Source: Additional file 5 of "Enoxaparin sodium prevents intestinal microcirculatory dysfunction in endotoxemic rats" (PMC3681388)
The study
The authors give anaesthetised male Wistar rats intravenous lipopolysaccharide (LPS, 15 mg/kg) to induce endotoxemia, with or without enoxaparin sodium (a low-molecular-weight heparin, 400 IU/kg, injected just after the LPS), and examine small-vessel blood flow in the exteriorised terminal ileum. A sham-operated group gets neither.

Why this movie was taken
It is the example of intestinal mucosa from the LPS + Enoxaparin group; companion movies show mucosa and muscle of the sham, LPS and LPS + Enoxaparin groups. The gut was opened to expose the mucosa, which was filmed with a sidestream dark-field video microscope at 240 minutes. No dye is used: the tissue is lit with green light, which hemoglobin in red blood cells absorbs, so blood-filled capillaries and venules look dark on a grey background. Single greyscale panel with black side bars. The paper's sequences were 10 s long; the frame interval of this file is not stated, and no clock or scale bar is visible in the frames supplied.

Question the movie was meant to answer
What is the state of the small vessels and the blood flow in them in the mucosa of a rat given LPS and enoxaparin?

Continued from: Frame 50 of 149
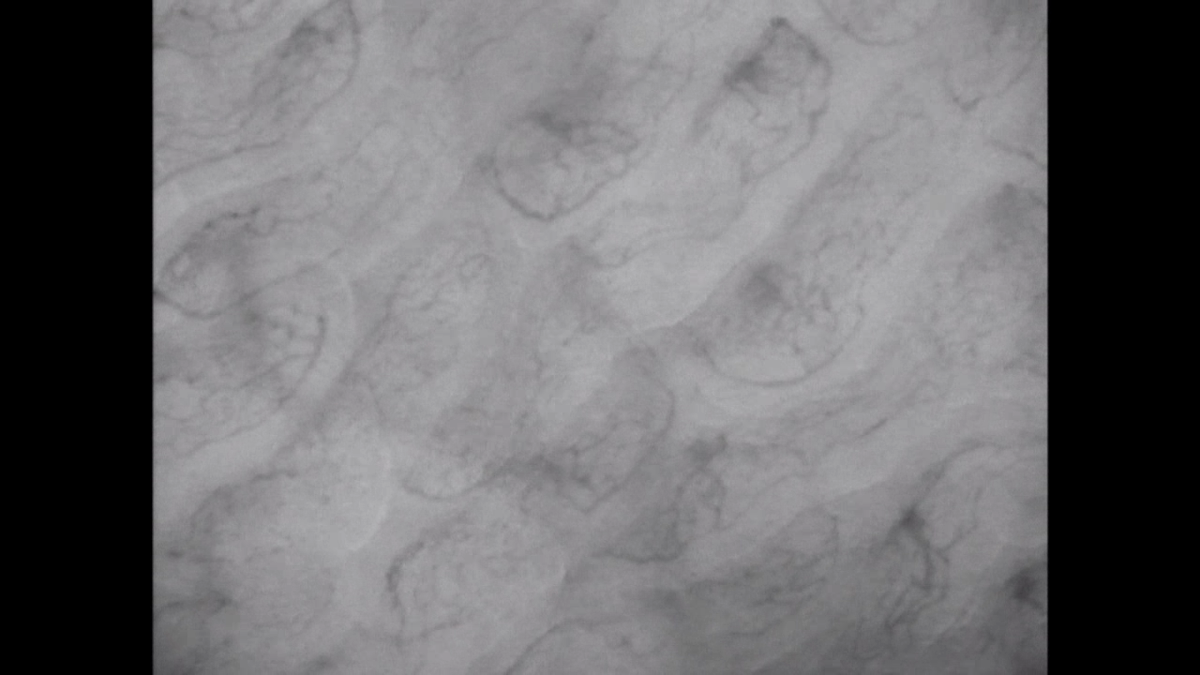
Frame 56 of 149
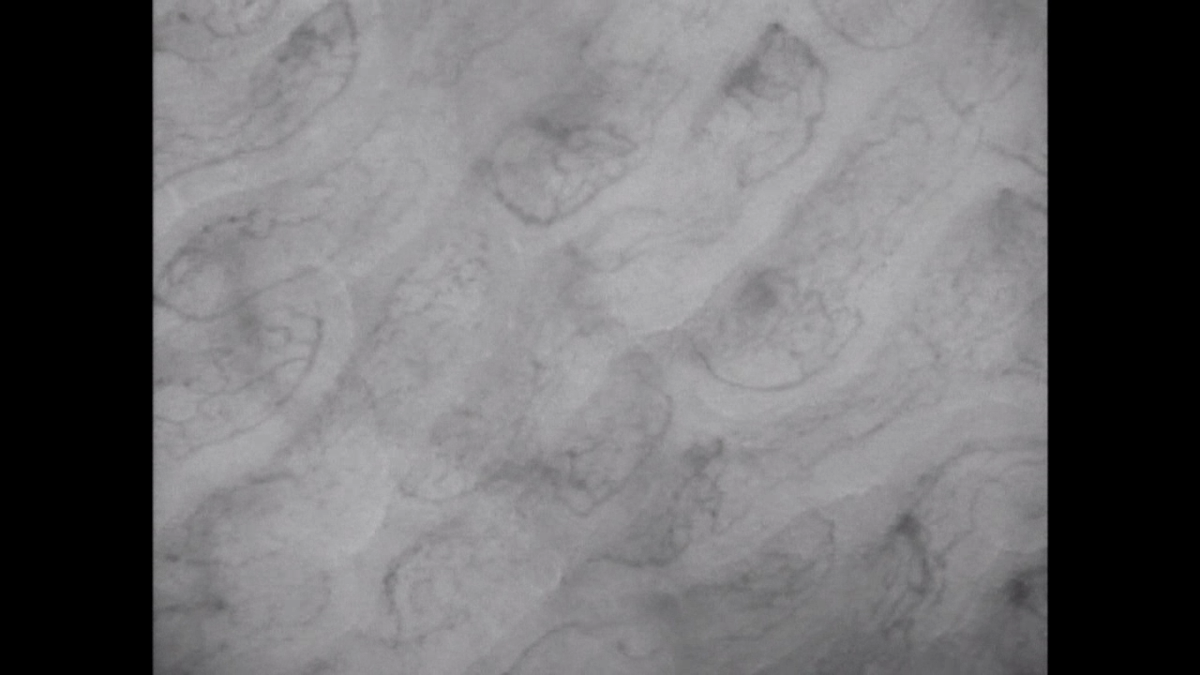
Plasma gaps run on through two villi at once. In the dark-capped villus, the break passes the shoulder and reaches the cap; in the villus farthest from the dark junction, another continues along the long marginal vessel toward the tip. Each moves toward its villus's dark patch, which fits drainage into collecting venules. Two villi moving blood independently, well away from the arc, make flow a property of the bed and not of one favoured vessel.

In the central villus, the upper side of the marginal vessel darkens slightly midway and then pales, while its course to the V-shaped tip persists. An uneven red-cell supply could do this, but the change is small and no front can be followed. The arc-shaped vessel remains dark without a new gap. Capillary meshes in several villi look crisper just after the mucosa snaps back, so better focus is more likely than recruitment of new capillaries. No marginal vessel drops out; enoxaparin's contribution still cannot be judged from this bed alone.

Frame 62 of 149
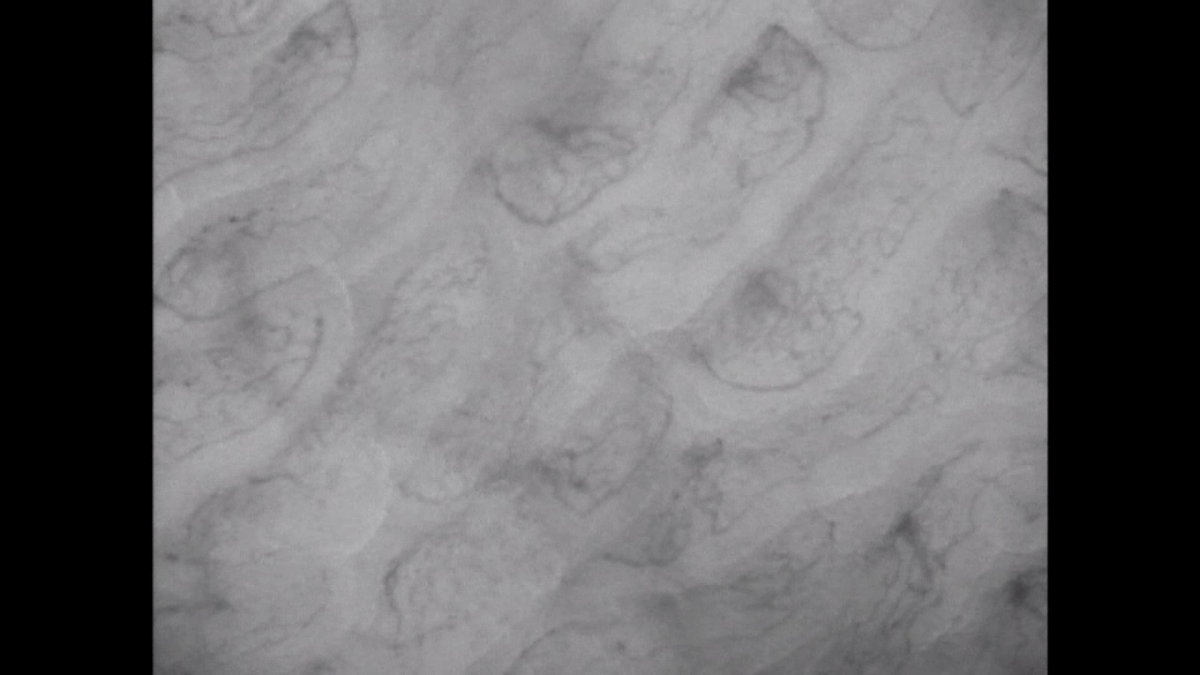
Red cells are thinning out in the branch that arches into the dark, likely venular, junction. The end farthest from the junction pales first, the middle becomes a thinner line, and the stretch next to the junction stays dark. Vessels around it keep their contrast, so a general loss of focus is a poor explanation.

This order fits a stretch of sparse blood entering the branch at its far end and heading toward the junction, the direction expected if the junction is a collecting venule. It has not yet reached the junction, so the trailing red cells there are probably the end of the previous train. An emptying branch could also be the start of lost perfusion; refilling would settle it.

In the villus farthest from this junction, the break in the marginal vessel completes its course to the tip and the column closes behind it. The arc-shaped vessel stays filled along its bottom, and the other marginal vessels persist.

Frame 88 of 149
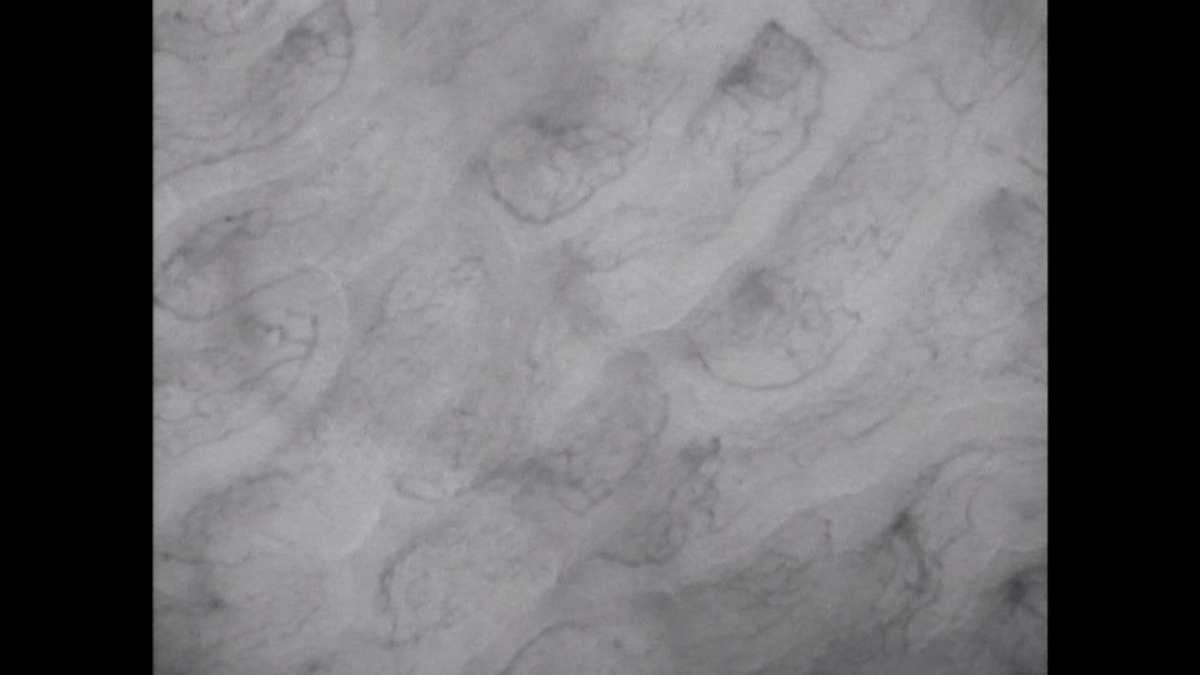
The branch arching into the dark, probably venular, junction shows its direction of flow. The sparse stretch moves along it until the part next to the junction pales, while the far part has already darkened again; the new column then advances to the junction, and the branch is full before the interval ends. This is passage and refilling, so my worry that the thinning marked lost perfusion does not hold, and it makes the junction a likely collecting venule.

Other vessels carry gaps too. A pale stretch drifts slowly along the hooked vessel toward its curled end, and near the end of the interval a break starts down a short vessel at the margin of the field. In a villus at the far side of the bed, with rung-like capillaries beside its marginal vessel, the upper part of the margin loses roughly a quarter of its contrast and stays paler; its rungs do not darken in exchange. That looks like a leaner red-cell supply, not closure. The central villus keeps its V-shaped vessel, and the arc-shaped vessel stays filled. Flow is thus direct in several villi, while enoxaparin's contribution remains unresolved.

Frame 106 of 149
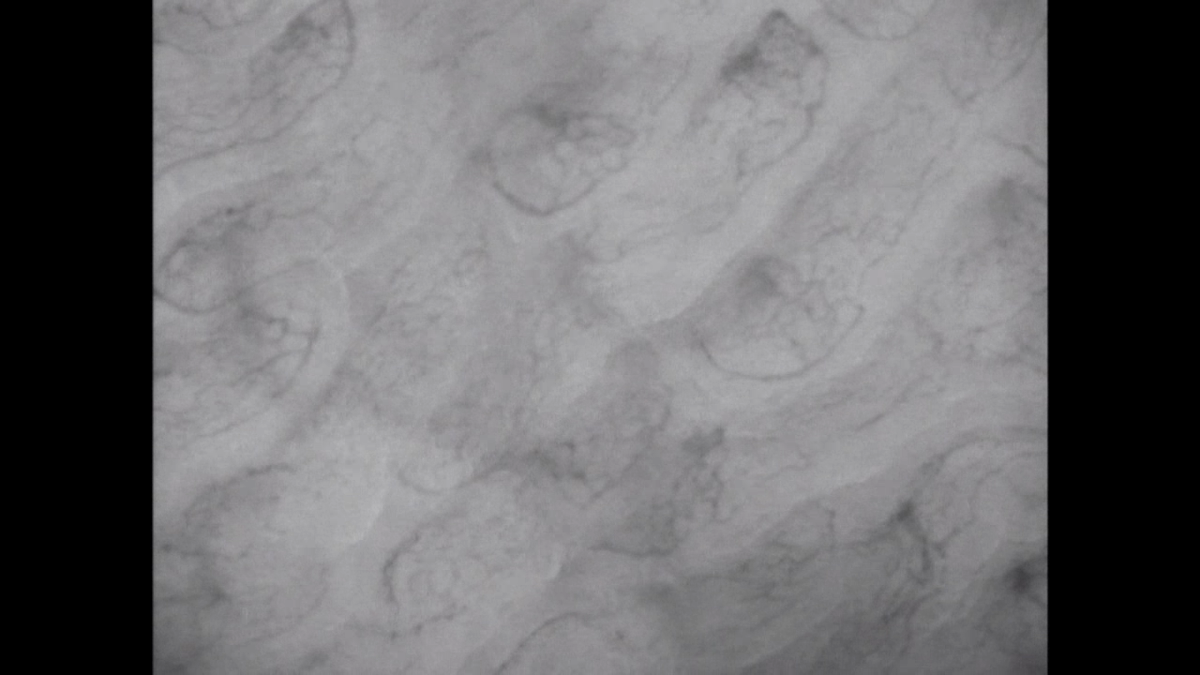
Plasma gaps pass through two more vessels. In the villus with rung-like capillaries, the lower marginal limb empties from its outer end, a new column follows from the same end, and the pale stretch moves up past the rungs into the upper limb within a few frames. The rungs stay filled while this happens, so the limb is open and its red-cell supply is simply uneven; its upper part remains leaner than it was earlier. The break in the short vessel at the margin of the field also completes its course in the first frames, with the column whole behind it.

The branch arching into the dark junction stays traceable with small rises and falls. The arc-shaped vessel keeps a thin, nearly unbroken column with no clear new gap. The central villus holds its V-shaped vessel for most of the interval, then fades at the end, when the whole mucosa shifts and blurs, so movement is as likely as emptying. Flow is sustained and widespread; enoxaparin's contribution is still unknown.

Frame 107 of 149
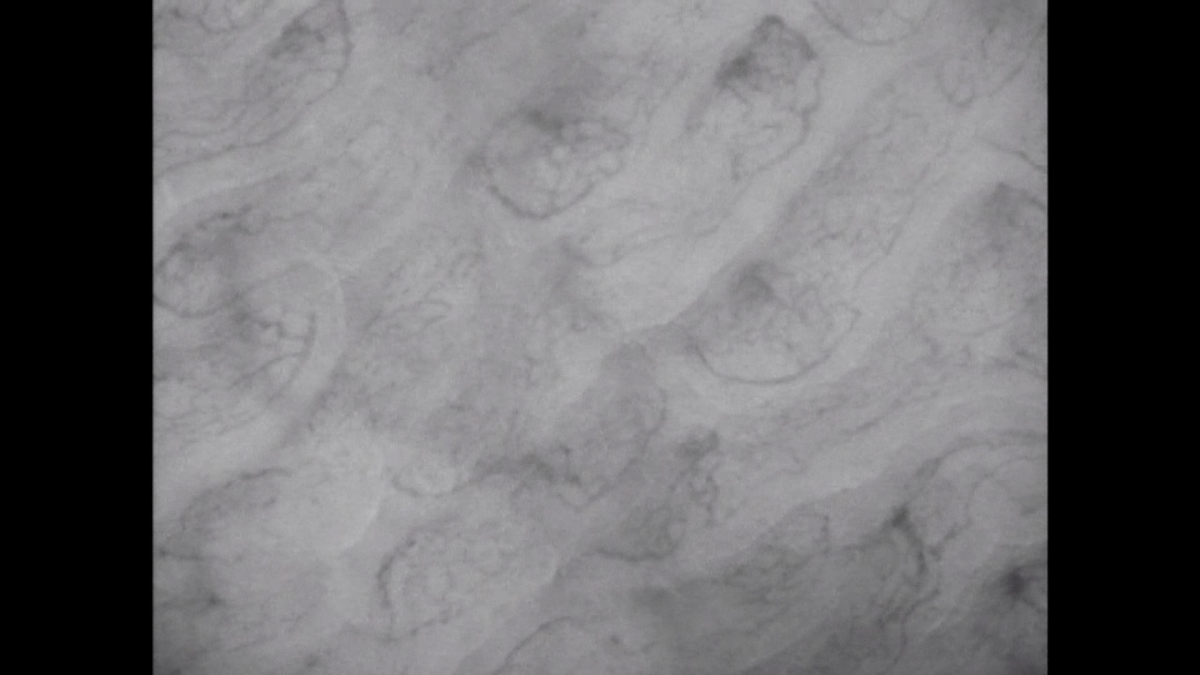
The central villus still has a red-cell-filled marginal vessel. Its V-shaped course, which had nearly vanished in the last frame, is traceable again along one limb, through the bend at the tip and into the start of the other. The beaded, curled vessel beside it sharpens in the same step. Both return within a single frame while the whole mucosa slides together by a small, similar amount, so recovery from motion blur or a focus change explains this better than a fresh red-cell train. Breathing or gut-wall movement probably drives the slide. The fading I reported at the end of the last interval therefore probably reflected movement rather than emptying.

The arc-shaped vessel stays continuous around its bottom, although its limb nearest the central villus looks thinner, which may be blur or sparser red cells. No travelling front or lasting dropout appears, so this step supports preserved filling but adds no new evidence about flow or enoxaparin.

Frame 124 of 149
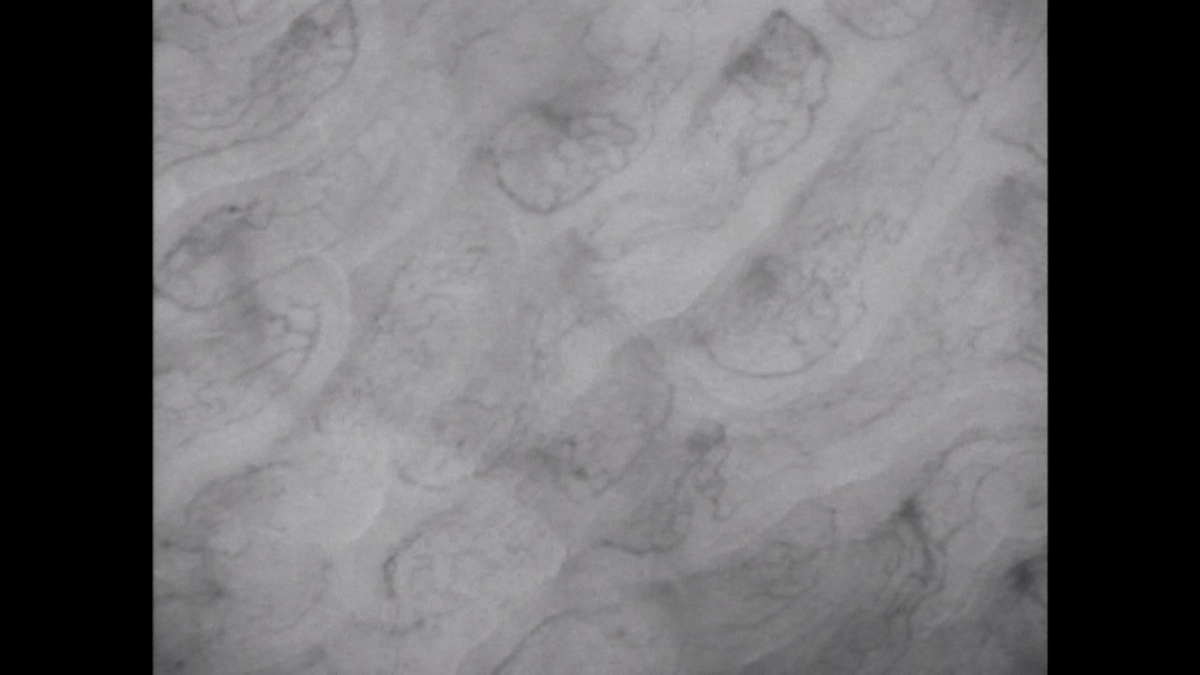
Plasma gaps cross the arc-shaped and central villi at almost the same time, so flow is now direct in the central villus as well. The arc begins as a continuous red-cell column. Its near limb and adjoining bottom then empty, a dark clump enters at the start next to the central villus, and the tail of the previous train remains farther round. The new column extends along the bottom with a distinct leading edge, and soon the arc is continuous again. The direction matches the earlier gaps, and if the file spans about 10 s, the whole exchange takes roughly half a second.

In the central villus, the upper margin darkens into a short segment with a pale stretch just ahead of it. That stretch travels down the limb, slowing as it goes, and reaches the V-shaped bend at the end, while red cells fill the limb behind it. A fixed clot cannot explain either passage. The two vessels start close together, so a common upstream branch probably sends both a lean period, though that branch is not visible. Other villi keep their filling, and crisper meshes accompany shared tissue shifts, so recruitment is doubtful. Enoxaparin's contribution remains untested.

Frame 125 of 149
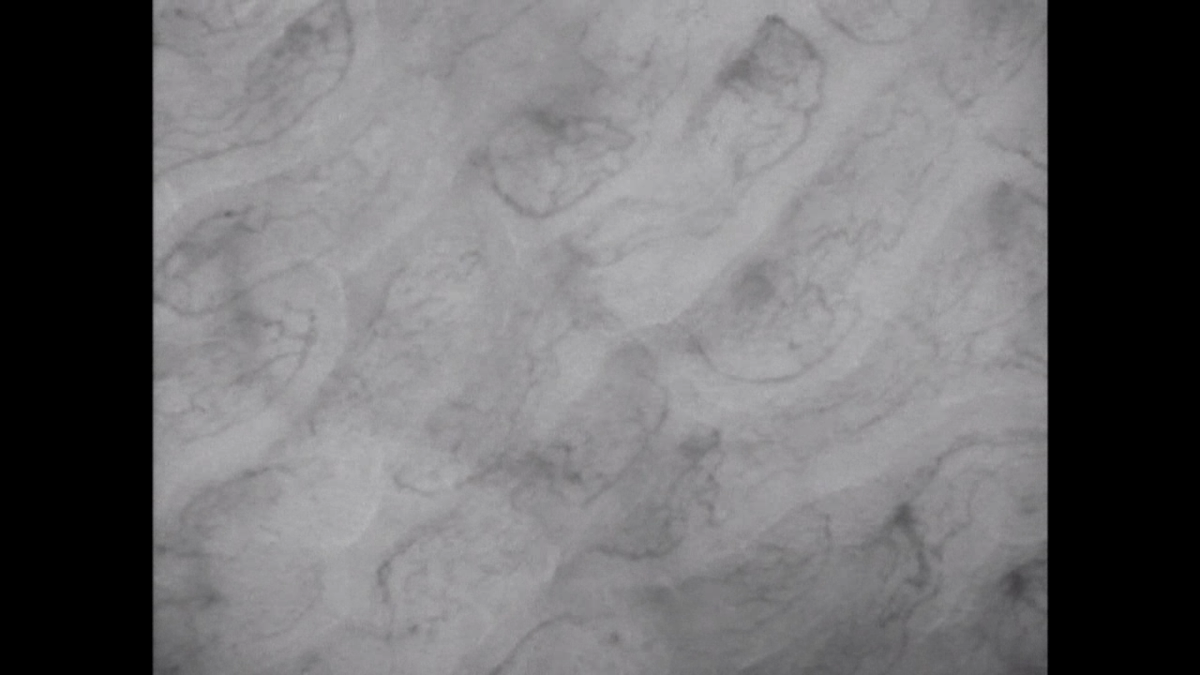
The mucosa mainly slides as one piece over this single-frame step, so breathing or gut-wall movement explains most of the change. Villi, marginal vessels and the dark, probably venular, patches all shift by a similar small amount and keep their shapes and filling.

Within that shared shift, the central villus's plasma gap sits just past the V-shaped bend. The limb running down to the tip is dark again near the bend, while the start of the other limb is pale. This fits the gap having rounded the tip from one limb into the other, although one step is too short to see it advance. The arc-shaped vessel is still traceable around its bottom after its last refilling, with no new gap. Fine meshes elsewhere soften or sharpen by villus, as a moving, uneven surface would produce. No vessel is convincingly lost or recruited.

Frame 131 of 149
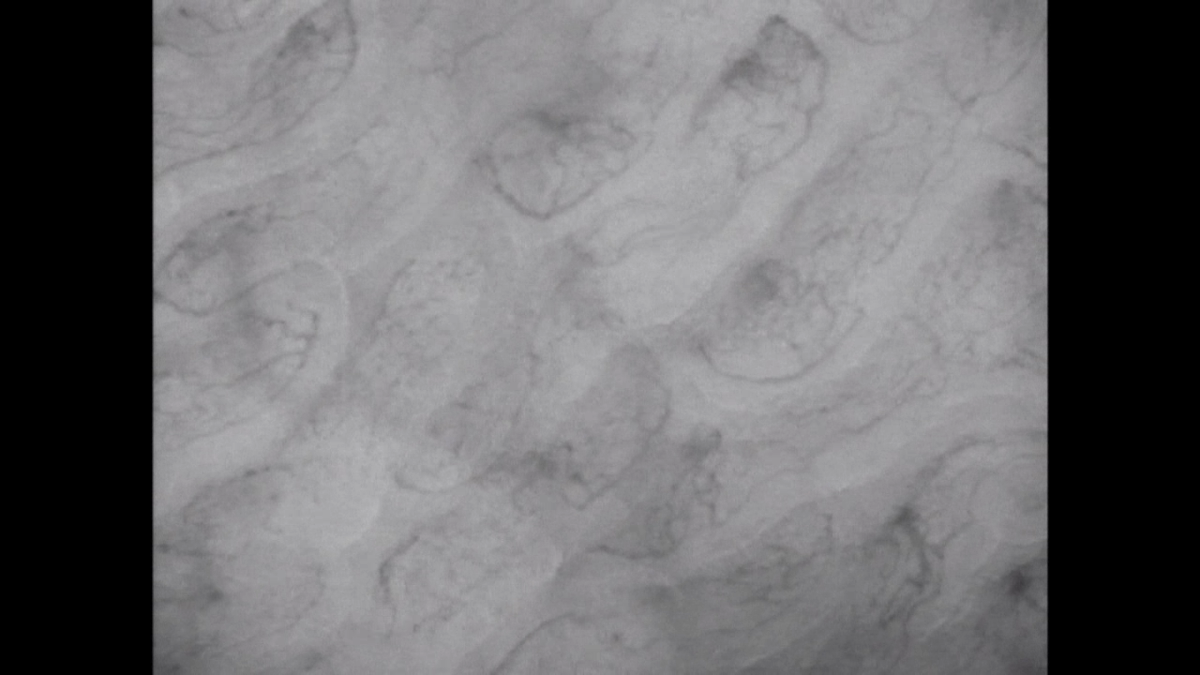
Blood is moving around the tip of the central villus. The plasma gap that came down one limb of the V-shaped marginal vessel now climbs the other limb frame by frame, more slowly than it descended, with red cells filling the bend behind it. One gap followed through both limbs shows that the marginal vessel is a continuous, open channel around the tip. The slower pace in the second limb could mean that side branches have drawn off part of the flow or that this limb is wider; neither can be seen directly.

The arc-shaped marginal vessel remains continuous after its last refilling, and no new gap crosses it. The branch arching into the dark, probably venular, junction stays a solid column, with little change beyond crispness. Inner capillary loops in other villi sharpen slightly as the mucosa settles after its shift, so better focus explains them more readily than recruitment. Marginal vessels show no lasting dropout, and enoxaparin's part in this remains untested.

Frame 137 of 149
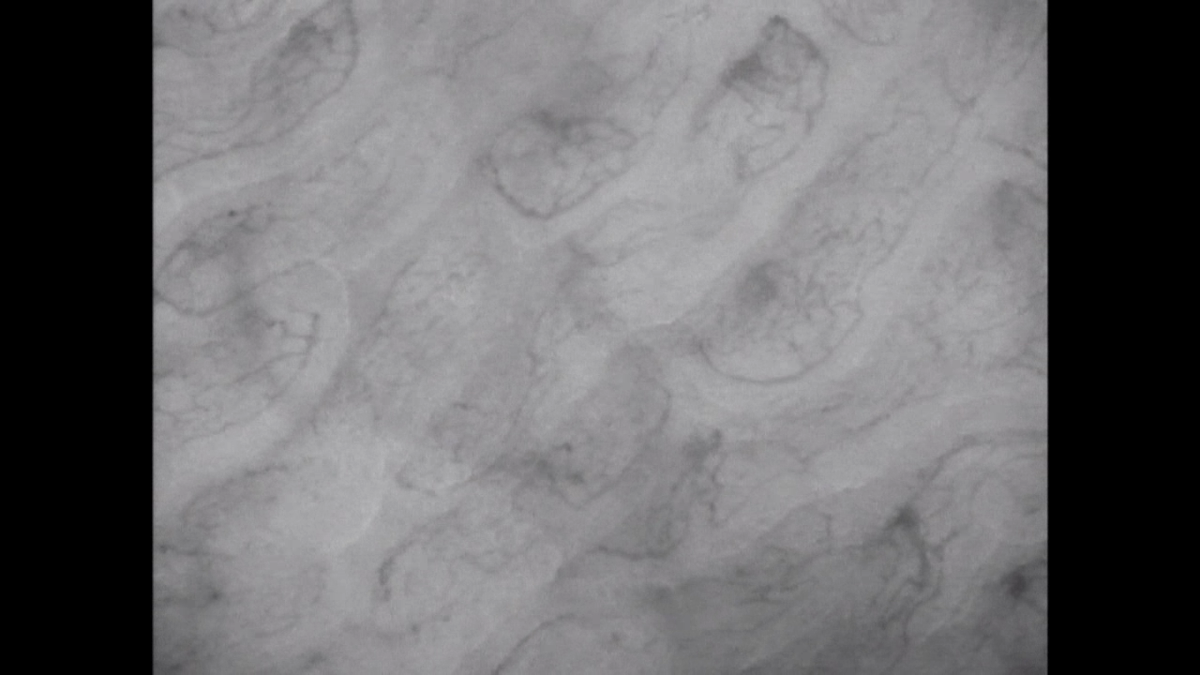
The plasma gap in the central villus finishes its climb, and the V-shaped marginal vessel closes behind it into a continuous line. Having passed down one limb, around the tip and up the other, it ends near the inner mesh, where the course becomes too fine to follow. Red cells follow it through, so no plug lies anywhere along that margin.

Elsewhere two new changes begin. An arched marginal vessel next to the dark-capped villus starts to empty at one end in the last frames. In the neighbouring villus on the other side of the central one, the thick marginal column also begins to lose contrast at its lower end, while its middle stays dark. Either could be a gap entering or the start of a fall in supply; it is too soon to tell. The branch arching into the dark junction stays a solid column and darkens a little beside the junction. The arc-shaped vessel stays continuous with no new gap, and crisper meshes in other villi are likelier focus than recruitment. Enoxaparin's role is still not shown.

